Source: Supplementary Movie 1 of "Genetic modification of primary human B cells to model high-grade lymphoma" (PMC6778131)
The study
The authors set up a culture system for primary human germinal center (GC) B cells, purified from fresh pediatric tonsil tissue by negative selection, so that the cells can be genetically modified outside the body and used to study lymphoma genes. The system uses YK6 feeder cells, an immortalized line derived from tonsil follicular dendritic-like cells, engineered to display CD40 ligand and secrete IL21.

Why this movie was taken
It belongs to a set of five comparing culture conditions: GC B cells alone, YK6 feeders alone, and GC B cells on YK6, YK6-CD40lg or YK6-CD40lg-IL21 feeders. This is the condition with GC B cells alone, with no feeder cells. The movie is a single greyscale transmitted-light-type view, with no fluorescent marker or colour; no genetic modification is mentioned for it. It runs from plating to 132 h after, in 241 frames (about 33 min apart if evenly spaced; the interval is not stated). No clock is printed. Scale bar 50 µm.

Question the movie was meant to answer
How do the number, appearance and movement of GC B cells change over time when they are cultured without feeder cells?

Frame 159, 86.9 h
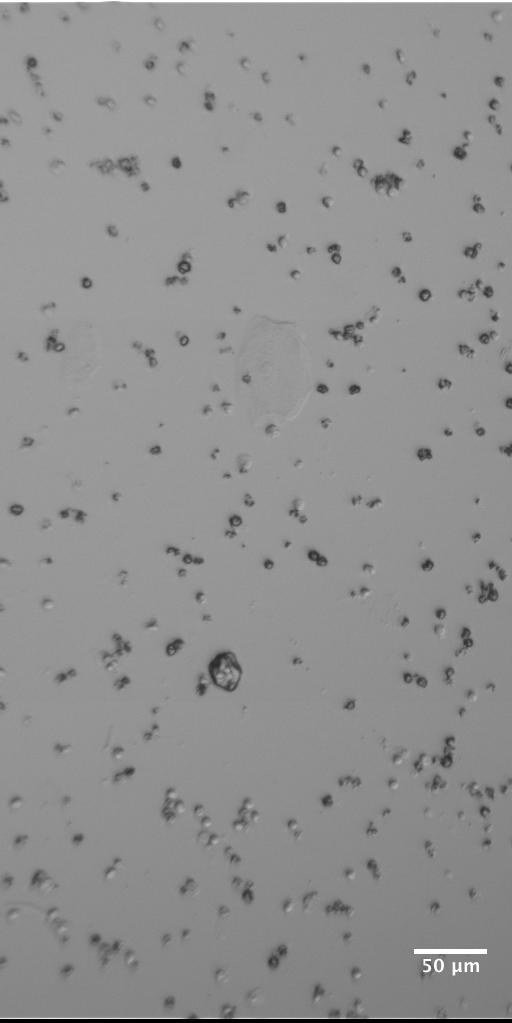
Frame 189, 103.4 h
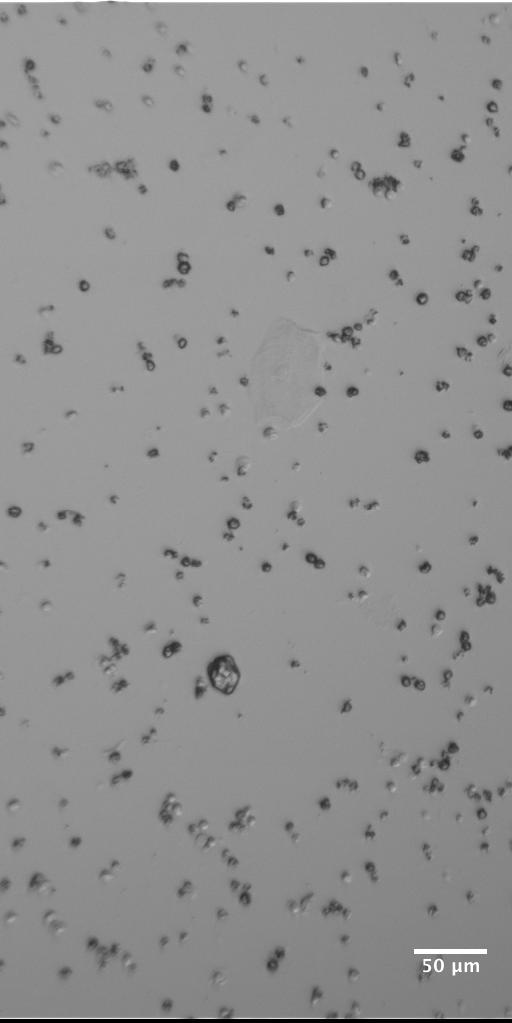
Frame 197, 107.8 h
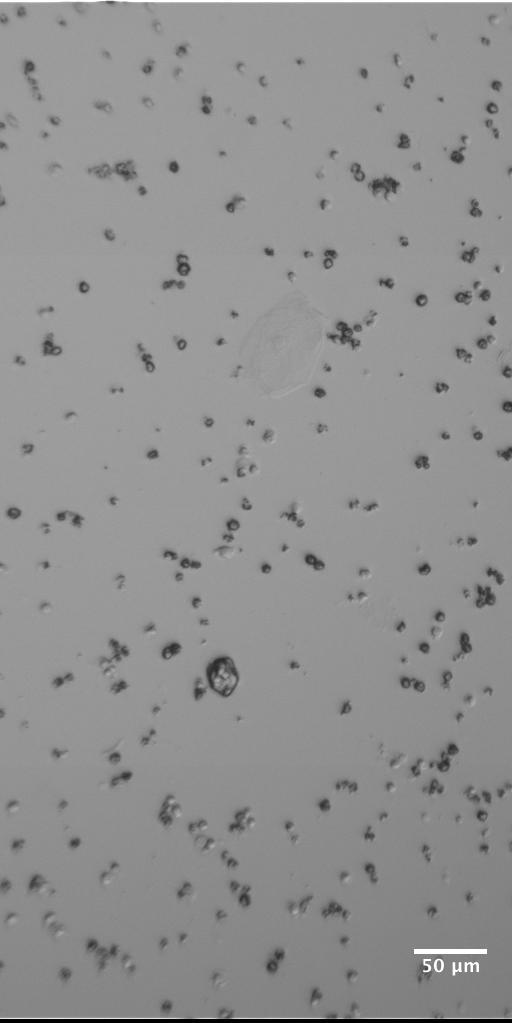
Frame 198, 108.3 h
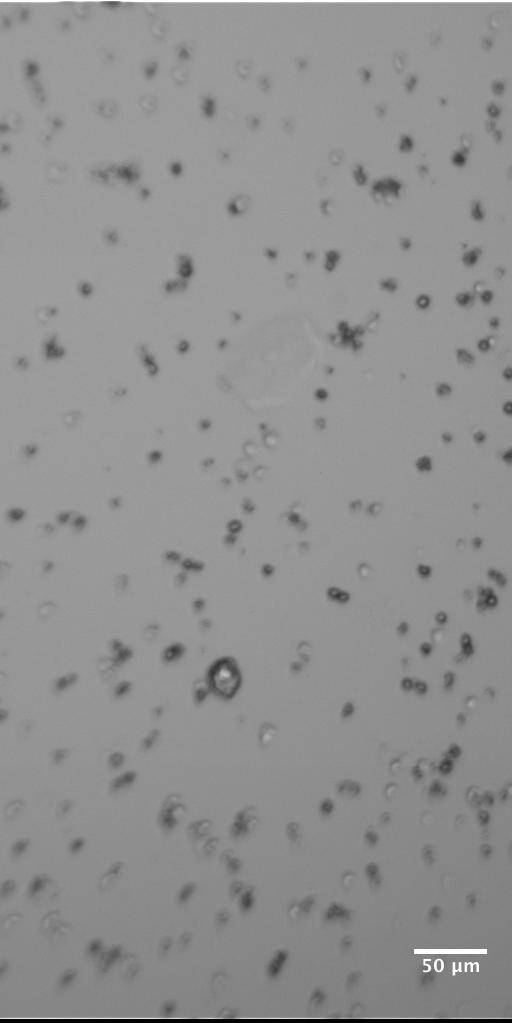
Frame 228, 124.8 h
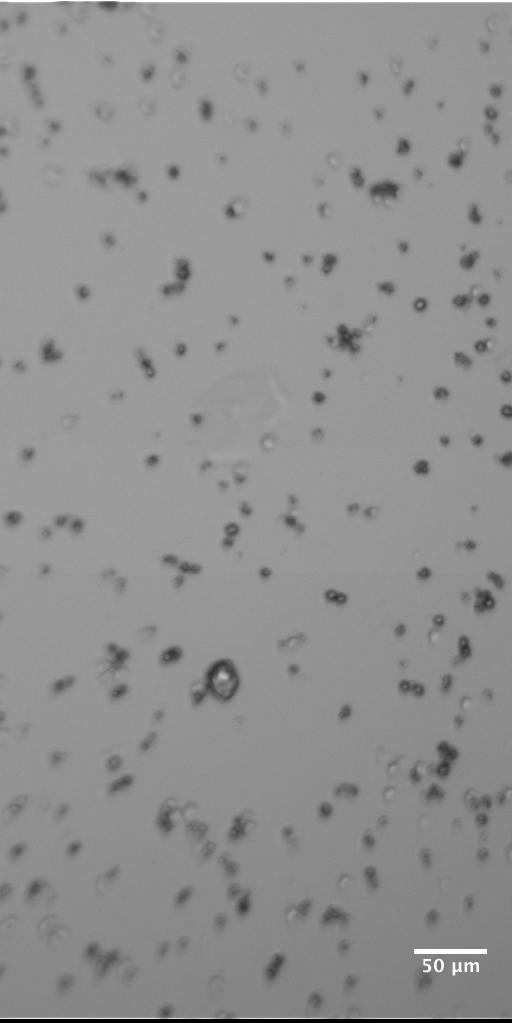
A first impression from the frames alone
A corpse-like body suddenly travels about 170 µm after days of immobility. The notes record this body fixed for a long time, touched by a pale elongated cell at 104.0 h, then moving 50-60 µm in each of three half hours (up to about 1.8 µm/min) before stopping beside other fixed cells. The contact sheets agree: one of two adjacent dark bodies is present at 103.4 h and gone by 105.6 h, while its neighbour stays. Dead cells do not crawl, so I infer either towing by a very thin or pale live cell (lymphocyte, phagocyte) or that dark, immobile cells can be dormant and restart. Either undermines using immobility or relocation as a viability measure. Identity across 33 min gaps is not certain.

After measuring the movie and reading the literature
A long-still dark cell breaks loose and moves
A dark, probably dead cell that had sat still for more than two days moved about 250 µm after a live cell touched it; it looks more like a loosened body rolling along than a cell coming back to life, but the cause was not tested.

Two things must be said first. Nothing in this movie tests whether the dark bodies are dead, and no measurement of flow or faster frames exists. The movement is seen; its cause is inferred.

Human germinal centre B cells kept without feeders mostly turn dark and stop moving. One such body stays within a few pixels for about 61 h while darkening. At frame 190 a pale elongated cell touches it. It then moves 5, 10, 56, 62 and 50 µm in successive frames, pauses, and moves again at 199-200 to join a fixed clump, about 250 µm from its start. A dark neighbour 22 µm away moves 0.6 µm or less per frame. The last leg follows a focus change at frame 198, so disturbance of the dish may have contributed.

In the first two moving frames the surroundings of the body are bare background, while the attached cell in frame 190 is clearly detected by the same measure. The close-up of frame 193 shows no companion either. The body stays round and dark, and its inner pattern changes during travel, as in rolling, though it was still changing at frame 196 when travel had almost ceased. I therefore favour a weakly stuck body knocked loose and then rolling or drifting.

Three other dark bodies in this movie also travelled more than 30 µm. All four went down and at least slightly right overall, which hints at tilt or slow flow. But the evidence is mixed. Contact one frame before departure is seen in one of four. In one, a pale partner left and reappeared beside it, which suits carrying or a pair moving together. Another followed a bent path after a pale cell had come near three frames earlier. The first and second body moved at very different speeds in the same half hours, and shorter shifts of dark bodies had no common direction. Active carrying is thus a serious rival, at about one in four; a dormant cell restarting is unlikely but not excluded.

The paper does not report this and does not judge viability by movement. Live neurons pulling corpses have been filmed, and floating of suspension cells is a known imaging nuisance. What is left is one more example, in four bodies of one movie, showing that a change of place alone does not prove a cell alive, if these bodies are dead. Feeder layers made the other movies unusable for this test.

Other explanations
(1) A live cell pulls or pushes it for much of the way, about 25%: for it, contact at 190, and C's pale partner travelling with it; against it for A, no companion in 191-193. From 193 the ring measure is spoiled by neighbours, and 33 min gaps can hide repeated pushes. (2) Dormant cell restarts, about 6%: the speed, up to 1.9 µm/min, is possible for a lymphocyte; against it, round dark body, no leading edge, changing inner pattern. Not excluded without a dye. (3) Identity swap, about 4% for A; higher for C (one 62.7 µm jump). (4) Stage drift: excluded by the neighbour.

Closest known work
Nearest: PMC3312890 (opened, passages): in injured brain cultures a live neuron adheres to a corpse by a process and pulls it, and astrocytes gather floating corpses; the same kind of event, other cells. PMC6706139 (opened, passages): Jurkat cells float through the imaging dish unless held under agarose; same passive displacement, but live cells and not long-stuck bodies. PMC3880260 (opened, passages): B lymphocytes tracked for 108 h; cells fated to die move faster; no restart of long-still bodies in those passages. Left as new: only an example in feeder-free human GC B cells of bodies moving after days of rest.

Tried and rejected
Automatic direction statistics were not used as proof: the dark list was mostly flicker of split clumps and missed most of the real events; the pale list gave resultant 0.14. A stricter detector recovered A, B, C and E in Movie 1 among 29 links, many of them flicker or wrong matches, and failed in Movie 3. A first three-movie run returned no output. A common flow acting on A and B at once was considered; their unequal speeds in frames 190-191 go against a simple version.

